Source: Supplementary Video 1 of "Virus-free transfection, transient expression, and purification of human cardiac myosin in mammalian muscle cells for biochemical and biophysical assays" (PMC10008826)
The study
The authors use a chemical reagent (JetPrime) instead of a virus to transfect mouse C2C12 muscle cells with the human β-cardiac myosin motor domain (S1L-eGFP-FLAG), purify it together with mouse light chains, and test its function.

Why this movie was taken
It is a representative in vitro motility assay of protein preparation 1, which had one round of affinity purification against actin ("deadheading") to remove inactive heads. There are no cells: myosin is held on a nitrocellulose-coated coverslip by anti-GFP antibodies, and rabbit actin filaments labelled with rhodamine-phalloidin (bright on dark) are added with 2 mM MgATP and methylcellulose. Only actin is visible; myosin is not. Single-panel epifluorescence, 63X objective, 25 °C, 5 frames/s; printed clock 0.0 to 19.8 s. Scale bar 10 µm.

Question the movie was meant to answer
What do actin filaments do on a surface coated with this myosin; do they move, and if so, how many and how fast?

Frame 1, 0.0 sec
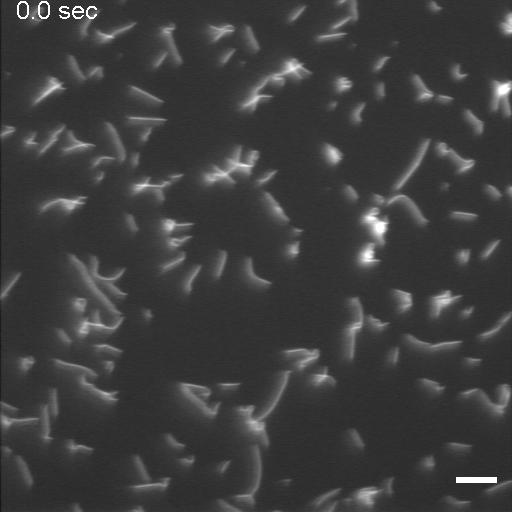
Unseen human β-cardiac myosin motor domains, tethered to the coverslip by their GFP tags, should be working as a bed of independent motors beneath the actin. In the known cycle, ATP releases a head from actin, hydrolysis re-primes its lever arm, the head rebinds, and phosphate release accompanies the power stroke; ADP then leaves and new ATP frees the head. Because the motors are fixed and the filaments free, each stroke pushes actin along pointed end first. A head that binds but cannot release with ATP acts as a brake, so this preparation was first cleared of such heads against actin. The assay asks whether the survivors can propel filaments, what fraction move, and how fast.

At the start, many separate filaments, mostly a few to about 10 µm long, lie along the surface in all orientations, held there by myosin, methylcellulose crowding or both. Several are bent, which could reflect uneven pushing, local pinning or simply how they landed. Brighter knots are probably crossed or aggregated filaments, which may move poorly. The smear beside many filaments looks optical, so it is not evidence of sliding. One frame cannot separate gliding from rigor-like binding; displacement along filament axes will.

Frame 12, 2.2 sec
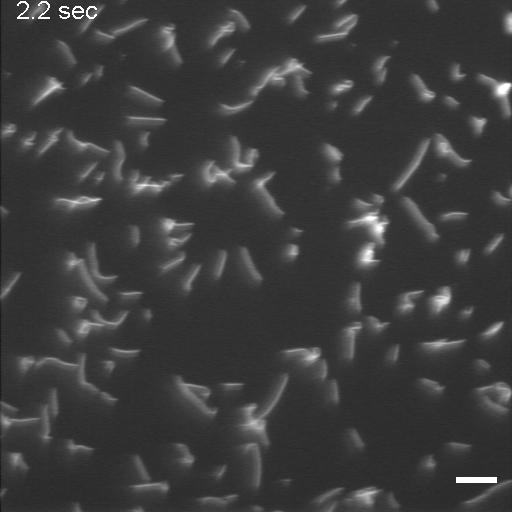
The myosin bed is working: many actin filaments slide steadily along their own axes, so enough tethered heads are cycling through ATP to produce net force. The arched filament beside the brightest clump travels roughly 4 µm in 2.2 s and straightens as its tail leaves the bend. The L-shaped filament near the centre does the same, its rear following the front around the corner. At least some bends are therefore paths taken during gliding. Rough tracking of several movers gives about 1 to 2 µm/s.

Other filaments hold still throughout, including the long one just above the arched mover and several near the left side, which rules out flow or stage drift. They are probably held by residual heads that bind without releasing, or lie where active motors are sparse; with myosin unseen, this movie cannot tell. Clumps are not wholly inert: a filament works its way out of the upper chain.

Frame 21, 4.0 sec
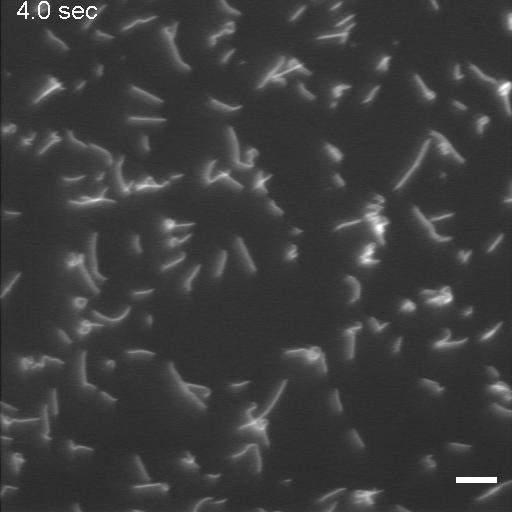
The myosin heads keep propelling actin at a steady rate, with no sign of ATP running out or of progressive stalling. The diagonal filament below the long stationary one advances about 3 µm in 1.8 s and bends its front end around a corner, while a short filament beside it slides the opposite way; both give roughly 1.5 to 2 µm/s. Opposing directions fit randomly tethered motors, with each filament's polarity setting its course. Turns probably arise when the unattached leading tip fluctuates and is caught by heads off the current line; its body then follows, as in the filament doubling back below the lower clump.

The upper chain is separating into independent gliders, and another filament emerges from the brightest clump, so these knots are at least partly temporary crossings. Focus sharpens late in this interval, which helps to resolve them. Below the central cluster, a gap opens in one apparent filament while its far end stays put. Overlapping filaments parting is likelier than severing under motor tension, because a brighter patch along this filament at the start probably marks where two lay over each other. The long stationary filament and several near the left side remain held, so propulsion is still not universal.

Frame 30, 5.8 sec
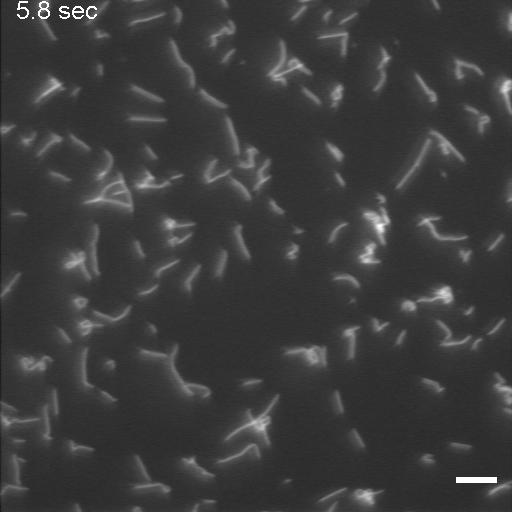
The myosin bed keeps its pace: a long filament near the top travels about 4 µm in 1.8 s, roughly 2 µm/s, while the shorter one below it, which earlier came out of the upper chain, keeps its own heading and curves up toward the long one's front. The two are nearly nose to nose, driven in opposite directions by the heads directly beneath each. The long filament of the lower bright knot slides about 4 µm through the crossing while the knot remains, so overlapping another filament does not by itself stop a glider. On the left, a tight bundle splays into a fan as its members take diverging paths and another filament glides past its end, so that bundle was not firmly crosslinked.

The filament emerging from the brightest clump is now free. The straight arm of the central L withdraws from a hook that stays behind, more likely two overlapping filaments parting than breakage, though severing cannot be excluded. The long stationary filament on the right and the parallel pair at upper left have still not moved, so their restraint outlasts several seconds.

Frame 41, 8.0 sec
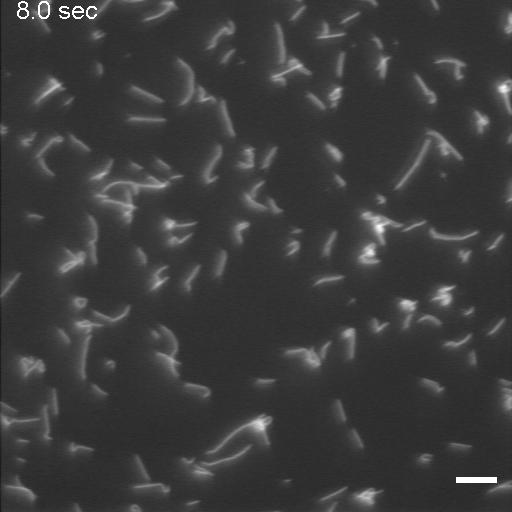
The tethered heads still sustain roughly 2 µm/s, and this interval shows what happens when propulsion meets resistance. The short filament beneath the long top one runs head-on into the long filament's descending front at about 6.2 s and crumples into a zigzag within about a second, probably because motors behind keep pushing a front that can no longer advance; flexible actin buckles under that compression. The long filament's front curls aside and keeps going, and the filament behind the buckled one still advances about 4 µm, so one collision does not halt its neighbours.

In the splayed bundle, one member glides out in a smooth arc until its front reaches a held filament in the adjacent cluster, where the front begins to bend downward. At the lower knot, the long filament's front advances about 5 µm, roughly 2.5 µm/s. Near the centre, a clear gap now separates the withdrawing filament from the hook, which stays put; overlap remains likelier than severing. The parallel pair and the long filament on the right are still held after 8 s.

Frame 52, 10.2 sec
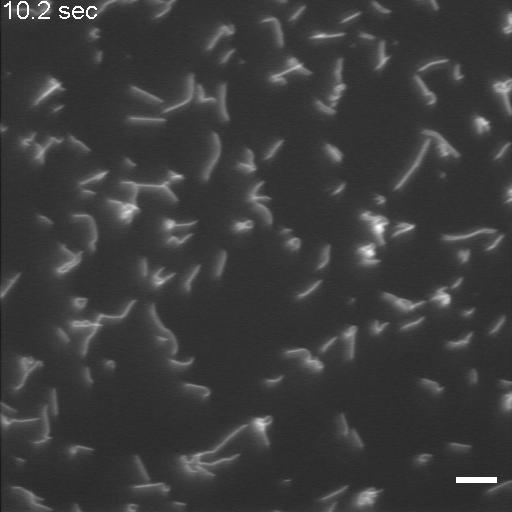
Halfway through, the myosin bed still drives actin at about 2 µm/s, so ATP is not visibly limiting. The long curled filament at upper left sends its front about 5 µm toward the parallel pair, and the bowed filament on the right advances by a similar amount. At left, the arced filament does not cross the held one: its front turns back down into the splayed bundle, whose members now pack into a bright clump. A separate short filament does slide past the held one and emerges beyond it. A held filament can therefore coincide with either a turn or a crossing.

The buckled filament stays crumpled while its neighbour slides past, so its restraint is probably local. Near the centre, a short hooked filament draws itself into a compact coil around a front that advances only about 1 µm. No neighbour touches it, so heads are probably pushing its rear against a front caught on the surface.

At the lower knot, the long filament's front runs into a second filament and a new tangle forms there by about 9 s; only afterwards does its tail clear the knot. At upper right, an upright filament glides over a short held one, so what looks like one filament shedding a piece is two filaments parting. The parallel pair and long right-hand filament remain held after 10 s.

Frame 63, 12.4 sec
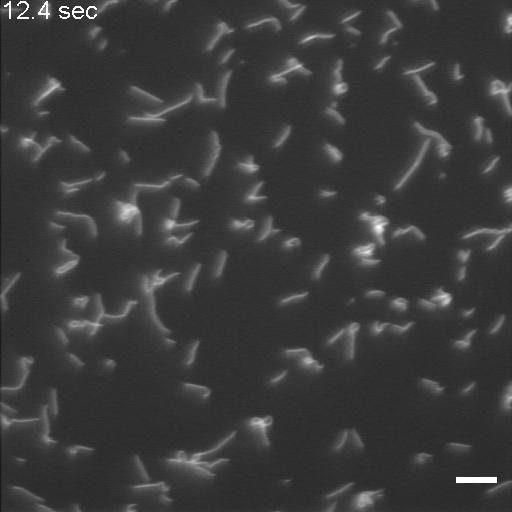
The tethered heads keep moving actin at about 2 to 2.5 µm/s, and meetings between filaments now show both the independence and the limits of that drive. At centre-left, the long filament slides upward while a short one glides down toward it at about 1.5 µm/s. Their fronts meet head-on at about 11.4 s and then overlap. A short filament lying across the long one's tail slides out sideways at about 1 µm/s, and the J-shaped filament below straightens as it follows its own turn.

At a branch-like junction farther left, one arm glides straight through and emerges beyond it while the hooked partner stays put, so the junction was an overlap. The curled filament's front reaches the lower member of the parallel pair and, instead of crossing it, bends to run alongside, without dragging it. That pair and the long right-hand filament remain held after 12 s, so their restraint is firm even where active heads lie close by.

A compact clump at upper right opens into two separate filaments. At lower right, two filaments that had met end to end draw apart as the mover slides past the held one, so no severing is needed there. The buckled filament keeps its sharp folds instead of escaping, consistent with heads still pushing against a local snag.

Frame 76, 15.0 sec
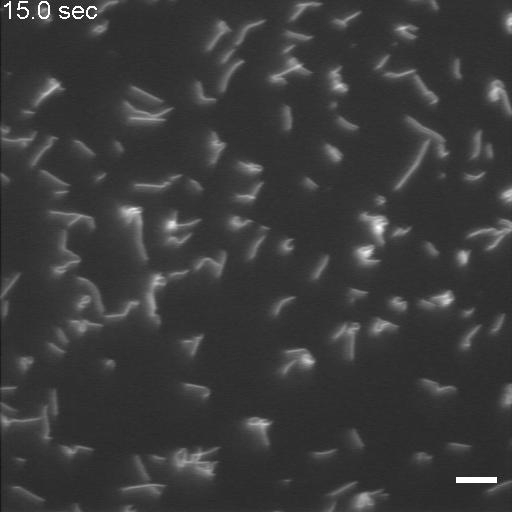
The myosin bed still delivers about 2 to 2.5 µm/s at 15 s, but more filaments now show what happens when that force meets resistance. The upright filament at upper centre-left shortens as its lower end advances toward a nearly fixed upper end and its middle kinks sideways: active heads probably push the rear while the front is snagged. The long filament at centre-left, still opposed by the short one it met head-on, draws up its lower end and becomes wavy, so an oncoming filament may resist much as a surface snag does. In the tangle below the lower knot, the long arm is drawn in.

Other filaments pass one another. Near the top right, two filaments arriving from opposite sides meet at about 12.6 s, cross, and lie stacked by 15 s, looking like one folded filament. Another slides about 6 µm out of the bright left clump, probably the arced filament that turned into it, since the trailing arm disappears as the clump shrinks. Another glides between the parallel pair without moving either member. One of two short neighbours arcs over and meets its stationary partner, which stays put. The parallel pair and long right-hand filament remain held, so strong local restraint persists amid active propulsion.

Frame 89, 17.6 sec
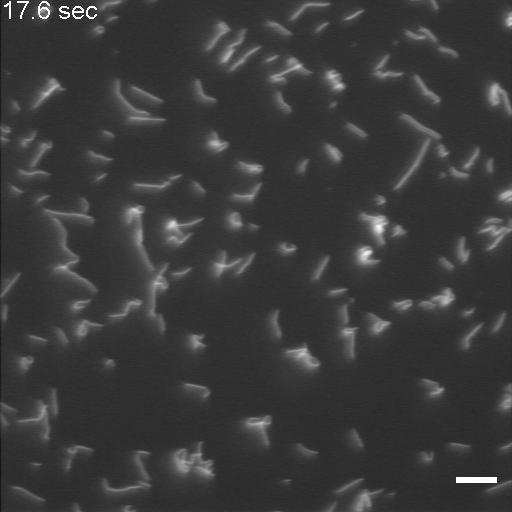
The heads still propel actin at about 2 µm/s late in the recording, with no general slowdown. The filament between the held parallel pair emerges on a curved course, its front advancing about 6 µm while both neighbours stay put. In the group of short filaments at centre-left, the arched one pulls straight through its held partner and emerges on the far side, again showing independent propulsion. On the left, a curved glider runs into the end of a zigzag filament, making two filaments look like one; this reflects meeting, not evident annealing.

The outcome of resistance varies. The upright filament at upper centre-left compacts further, probably because motors push against a caught front. At lower right, a glider that has reached the end of a held filament piles up against it. Yet the two stacked filaments near the top right slide apart and move on, and at the foot of the centre-left junction a short filament begins to slide out, probably the one that met the long filament head-on. Opposed filaments can therefore work past each other, whereas the parallel pair and long right-hand filament remain held.

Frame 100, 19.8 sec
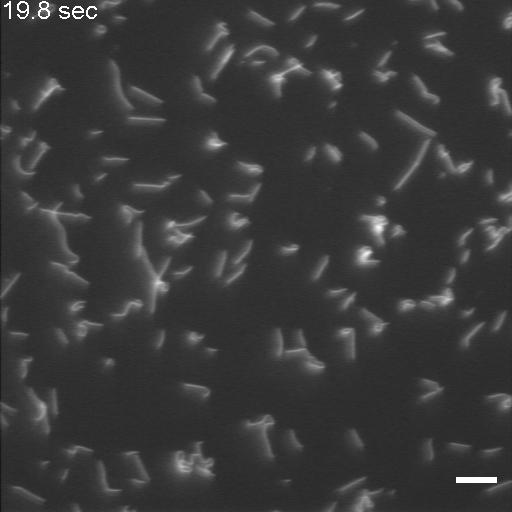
At the end of the recording, the tethered heads still propel actin at about 2 µm/s: the curved filament leaving the held parallel pair advances its front about 5 µm in 2.2 s. Neighbours still choose opposite courses. Near the top, one filament bends into an arch as it glides one way while the one beside it slides the other.

Several contacts come apart. In the group of short filaments at centre-left, two members slide past each other and all three end up separate. A short filament leaves the foot of the long junction with a clear gap, probably the one that entered from the other end against the long filament, which would mean it has run the junction's whole length. The zigzag and lower filament at far left part as well, supporting a temporary meeting rather than annealing.

The parallel pair and long right-hand filament stay in place, and the compact upper centre-left filament does not unfold. Across 20 s, this preparation thus drives sustained gliding, but a substantial minority stays restrained. Residual rigor-like heads, sparse motors or surface snags could explain that; one cleared preparation without an uncleared comparison cannot show how much deadheading helped.

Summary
Human β-cardiac myosin heads, tethered to glass by their GFP tags and unseen here, spend ATP pulling on the rhodamine-labelled actin above them. Each head binds, strokes and releases independently, so a filament glides along its own axis in the direction set by its polarity.

Gliding is clear by 2 to 4 s and continues to 19.8 s with no general slowdown. Filaments round corners, take opposite courses and often pass through crossings. The central cluster loosens into separate gliders by 10 s; the left bundle splays, then packs into a bright clump, from which a filament slides out by 15 s.

Motion also meets resistance. From about 6 s some filaments zigzag or coil, probably because heads push the rear against a front that cannot advance. Some such fronts have met an oncoming or held filament; others stop with nothing visible touching them. Filaments converging below the lower knot form a new tangle by about 9 s, which is compact by 15 s and persists. The parallel pair at upper left and the long filament at right never move, so active propulsion and firm local restraint coexist throughout.

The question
Actin filaments do move: the majority glide along their axes at some time. Tracking whole filaments during smooth runs gives a median near 1.5 µm/s, with the fastest tenth near 2.1 µm/s; fronts of long, unhindered gliders cover 2 to 2.4 µm/s, such as the filament leaving the parallel pair, which advances about 11 µm between 15.0 and 19.8 s. Other β-cardiac preparations glide at about 1.5 to 1.7 µm/s (PMC12597268). Between about 35 and 40% of the distinguishable filaments and clumps stay in place for all 20 s; overlaps prevent an exact count.

The movie cannot show what holds the stationary actin. In skeletal myosin, removing ATP-insensitive heads raises the moving fraction (PMC6494787). The companion recording of a second preparation, cleared twice, fits that: only about 10 to 17% stays in place by the same measure, and smooth movers have a median near 1.7 µm/s. Because that is a different protein preparation and no uncleared sample appears, the effect of clearing is not isolated.

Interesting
1. One filament near the held right-hand filament creeps intermittently: its front advances about 2 µm from 4.0 to 10.2 s, then about 5 µm by 15.0 s. Partial drag from a few non-releasing heads could explain this. I am moderately sure of the motion and unsure of the cause. Adding known amounts of inactivated heads while tracking pauses would test it.

2. Head-on meetings end differently. Near the top, a short filament that meets a long one at 6.2 s crumples and stays folded for several seconds; at top right, two filaments that meet at about 12.6 s cross and move on within about 5 s; at centre-left, a short filament overlaps an opposing long one from about 11.4 s, and one of matching length leaves the far end at about 17 to 18 s. The meetings are clear, but that last identity is probable, not certain. Which outcome occurs may depend on how firmly heads hold each front to the surface; that is a guess. Varying motor density and scoring collisions by angle would test it.

3. Apparent filaments divide. At upper right and lower right the pieces can be traced back to separate filaments that had met, so no severing is needed. Near the centre, where a hook stays behind as its partner withdraws, overlap parting is likelier than motor-driven severing, with moderate confidence. Mixing two actin labels and tracking filament lengths, with and without ATP, would distinguish them.

